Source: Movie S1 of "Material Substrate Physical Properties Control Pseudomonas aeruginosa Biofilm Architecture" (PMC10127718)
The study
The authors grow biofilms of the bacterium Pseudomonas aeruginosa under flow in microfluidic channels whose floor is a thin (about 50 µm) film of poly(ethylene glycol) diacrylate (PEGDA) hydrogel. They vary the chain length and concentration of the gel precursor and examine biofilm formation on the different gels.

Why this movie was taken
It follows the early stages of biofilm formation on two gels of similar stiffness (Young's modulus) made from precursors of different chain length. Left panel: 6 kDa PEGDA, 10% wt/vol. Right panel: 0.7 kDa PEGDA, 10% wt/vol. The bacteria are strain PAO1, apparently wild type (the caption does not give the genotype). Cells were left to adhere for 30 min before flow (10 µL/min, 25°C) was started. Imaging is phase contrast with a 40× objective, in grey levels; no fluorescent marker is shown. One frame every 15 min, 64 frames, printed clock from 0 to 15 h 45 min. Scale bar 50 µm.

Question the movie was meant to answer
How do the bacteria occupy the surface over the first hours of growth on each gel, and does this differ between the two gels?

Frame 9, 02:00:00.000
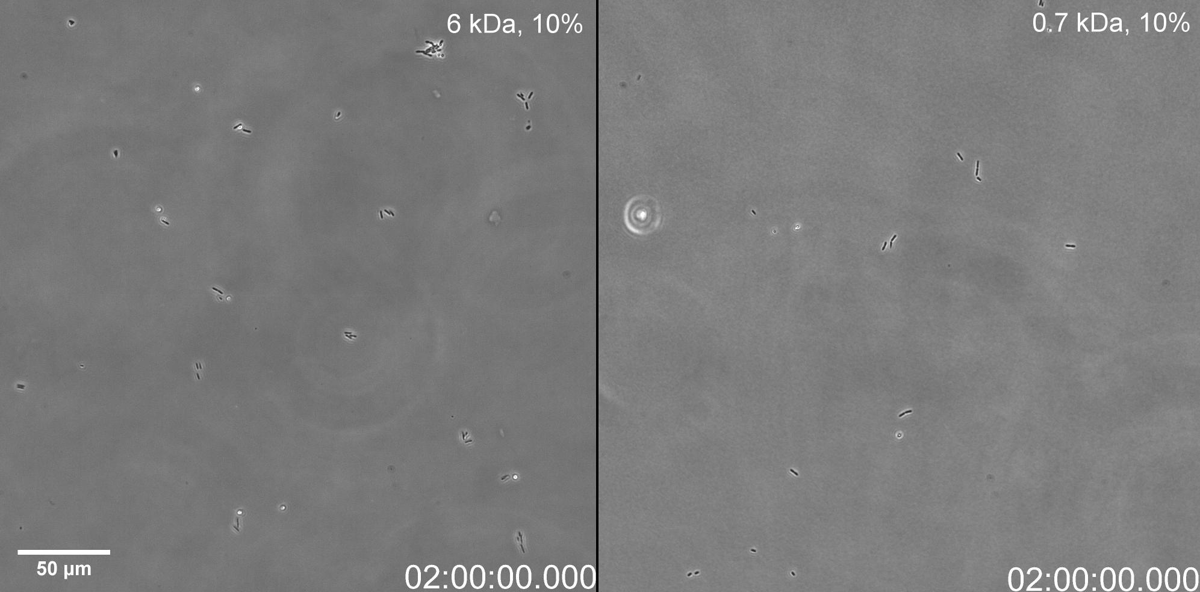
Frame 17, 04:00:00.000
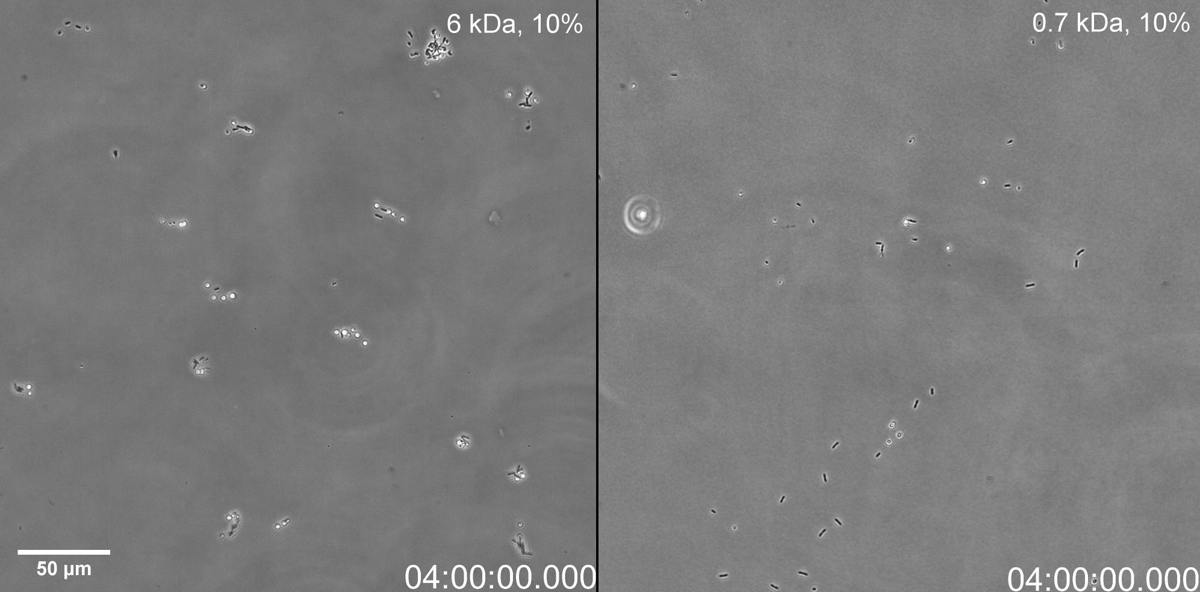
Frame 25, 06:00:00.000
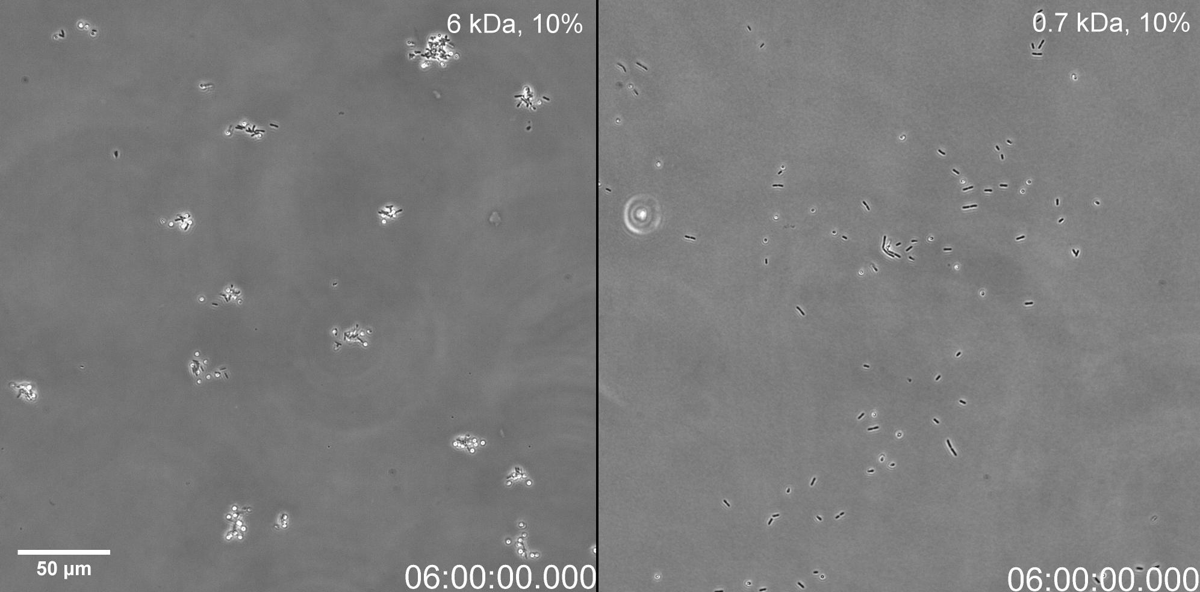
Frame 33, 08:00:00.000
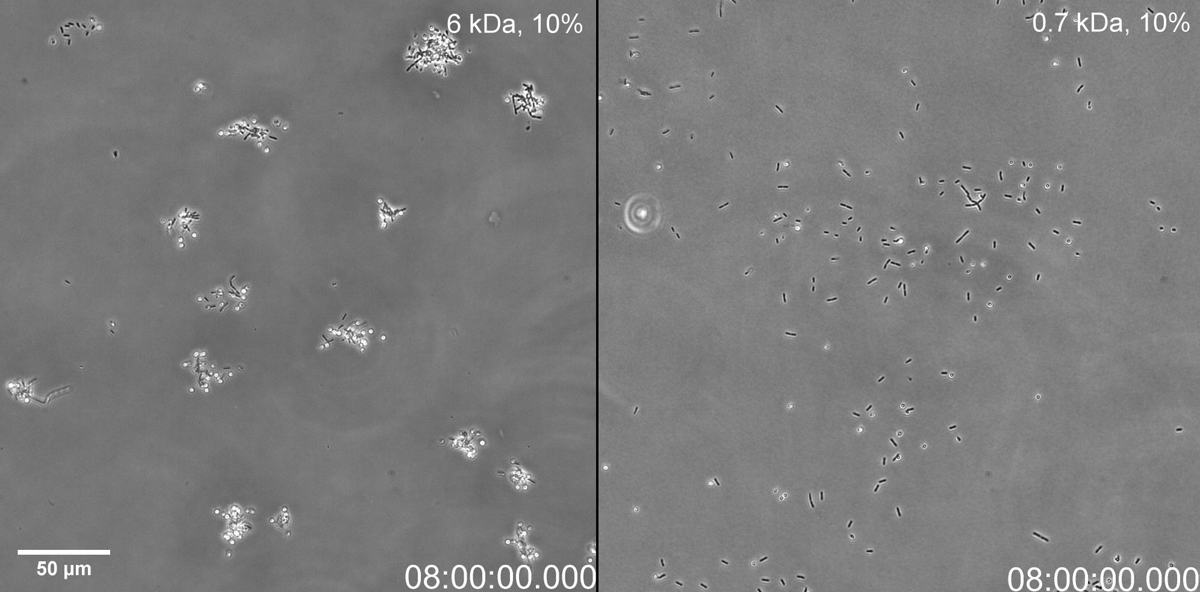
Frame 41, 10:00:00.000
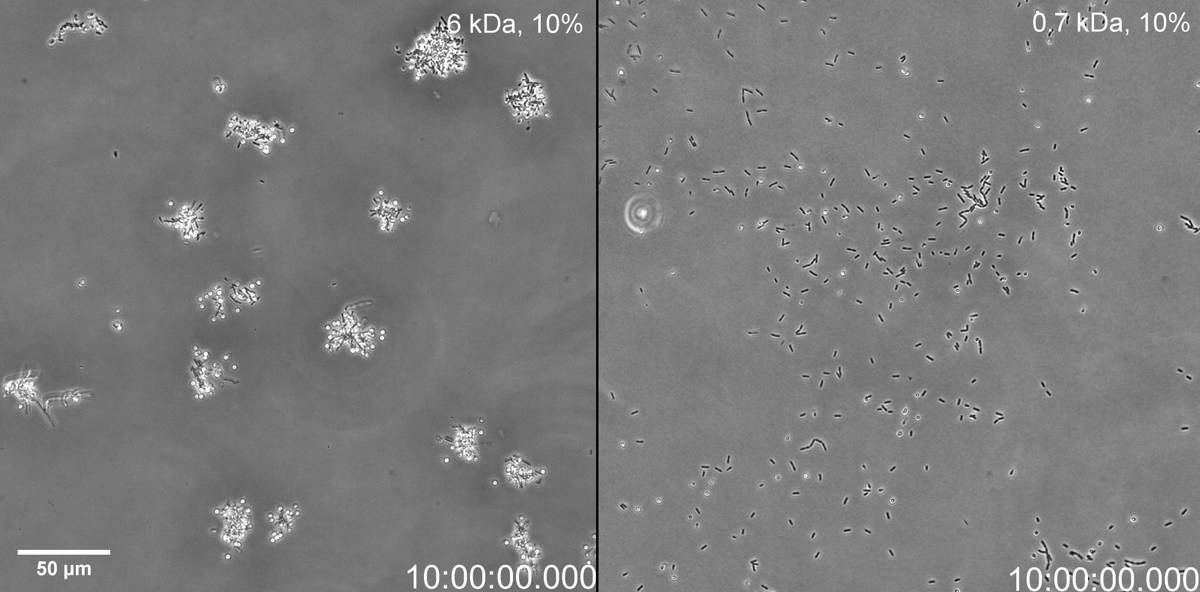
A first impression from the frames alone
An upright founder lineage keeps almost no daughters for hours and twice re-founds itself about 10 µm to the same side. Seen: by 01:45 two upright cells stand about 10 µm apart. By 02:00 only the one further right remains, and it appears as a single upright body in nearly every sampled frame until about 05:15. At 06:45 a row of about three lying rods extends from it to the right. From 07:00 to 09:00 upright bodies are seen at the old site and about 10 µm to the right in several frames. By 09:15 the old site is empty and the right-hand site persists, becoming a compact group from about 10 h. Neighbouring founders made ten or more retained cells by 6 h. Known: vertically attached P. aeruginosa can release daughters into flow, and asymmetric division between a stationary and a departing cell has been described. Inference: the upright mother may shed its free distal daughters, and occasionally a short chain lies down, anchors at its far end and breaks behind. The later switch to retention would then be a change of state in the same lineage on an unchanged gel. The rightward step matches the direction in which many files trail, so flow may set it.

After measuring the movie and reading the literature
Upright founder may shed daughters before keeping them
One upright bacterium on the soft long-chain gel stays single for hours while its brightness rises and falls hourly, as if it divides and loses each daughter, before its descendants settle about 10 micrometres away and form a late, small colony.

On the long-chain gel most founder bacteria keep enough descendants to make a small cluster within six hours. One of 17 growing founders stays single and then makes a late colony; another is lost entirely. The odd one starts as a lying rod that divides; one daughter stands on end and the other disappears. Two upright bodies stand 11.6 µm apart at 01:45, only the right site is occupied at 02:00, and a single upright body is seen in all 14 frames to 05:15, with almost nothing around it. At six hours its area is 188 pixels against a median of 702 for fifteen others.

Does it divide? No departing daughter was seen: none at any of three brightness falls. The evidence is indirect. The body brightens and abruptly dims at 02:30, 03:30 and 04:30, an hour apart, as a lengthening and dividing upright cell should. Static objects do not show this, and an earlier fall coincides with two bodies becoming visible. On the other gel one upright cell dims four times, each time with a short rod beside it by eye.

Automatic checks are mixed. A first test over 20 upright tracks found no excess of new signal at falls (9 of 39 against 38 of 180, p = 0.47). A second, counting dark rods, found one (11 of 37 against 21 of 182, p = 0.007), all on the short-chain gel. Both missed three of the four births visible by eye. Only 4 of 20 tracks are hourly. I hold repeated division with a lost daughter as likely (0.75) for this cell, not as a rule for upright cells.

The two re-foundings are less tidy. At 15 min sampling the first could be a moved cell, a daughter, or a reattached one. For the second, three rods do lie down at 06:45, but the right-hand body seen at 07:00 does not persist, and at 08:00 all cells are at the old site. The final site fills only when this cluster splits. Anchoring by the far end of a chain is not supported. Chance can explain the later retention without a change of state. Satellites lie to the right of some large colonies in Fig. S1, but flow direction is not shown and one lineage cannot establish a bias.

The source paper was not found to report this. Lee et al. 2020 already describe P. aeruginosa lineages in which one daughter leaves at division, and one where a later division loses none. What is left is a single well-followed example on a hydrogel.

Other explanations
(a) Growth arrest at 2-5 h. For: one body, no daughter seen (0/3). Against: hourly brightening and falls. 0.12.

(b) Falls are tilt or focus. For: frame 17 shows a tilt; several falls elsewhere are tilts. Against: static objects unchanged, regular spacing, 0 of 3 target falls exposed a dark centre. 0.13, overlapping with (a).

(c) Right-hand bodies come from the flow. For: at frame 7 the bodies are already 9 µm apart after one step. Against: the frame 24-28 chain and the frame 33-34 split arise at the site. First step 0.2, second 0.05.

(d) Chance, no switch. Lee et al. report 143 detachments against 289 divisions in PAO1, roughly 0.5 lost per division. At that rate (borrowed from another surface) five losses in a row have p about 0.03, or about 0.5 expected among 17 founders. 0.6.

(e) Twitching moves cells. Mean 0.06 µm/min on this gel, though near the retraction-mutant baseline. For: bodies move apart in frames 7-8; cluster splits in frames 33-34. Contributes, 0.6.

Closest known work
NEAREST OPENED: PMC7042694, Lee et al. 2020 (passages). Same: PAO1/PA14 family trees with 'one-legged' nodes where one daughter detaches at division; PAO1 143 detachments (33%) against 289 divisions; a PA14 tree in which reduced appendage activity at about 6 h coincides with a division losing no daughter; near-vertical posture linked to detachment. Left as new: one upright body on a hydrogel staying in place through about three hourly brightness cycles, and the late colony from it. Not a new principle.

PMC11263347, E. coli growth arrest in flow (opened at passages): a rival, disfavoured by the hourly falls.

Abstract only: PMC6615863 (Wsp heterogeneity, unequal founders) and PMC3861689 (c-di-GMP heterogeneity arising at division); PMC5856753 (polar adhesion of E. coli and P. aeruginosa); PMC6581867 (Caulobacter pili turn cells upright), a check. Gibiansky 2010 seen only as a citation. Touch-Seed-and-Go recalled, not found.

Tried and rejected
Null: annulus test of new signal at falls, 9/39 against 38/180, p = 0.47; it found 1 of the 4 births visible by eye in the 0.7 kDa control, so it is insensitive. Second detector, dark rods: 11/37 against 21/182, p = 0.007; early 0.7 kDa tracks 5/12 against 8/67, p = 0.02; it too found 1 of those 4. Steps within a track are not independent, so these p values are optimistic. 16 of 20 tracks not periodic. The 6 kDa body at 586,458 is saturated and its frame-49 fall goes with a retained second body. Rejected: the frame-28 row as source of the final site. Not measured: flow direction and field-wide step bias; the rightward claim rests on one lineage. Area doubling of 2.6 h not used, being projected area.

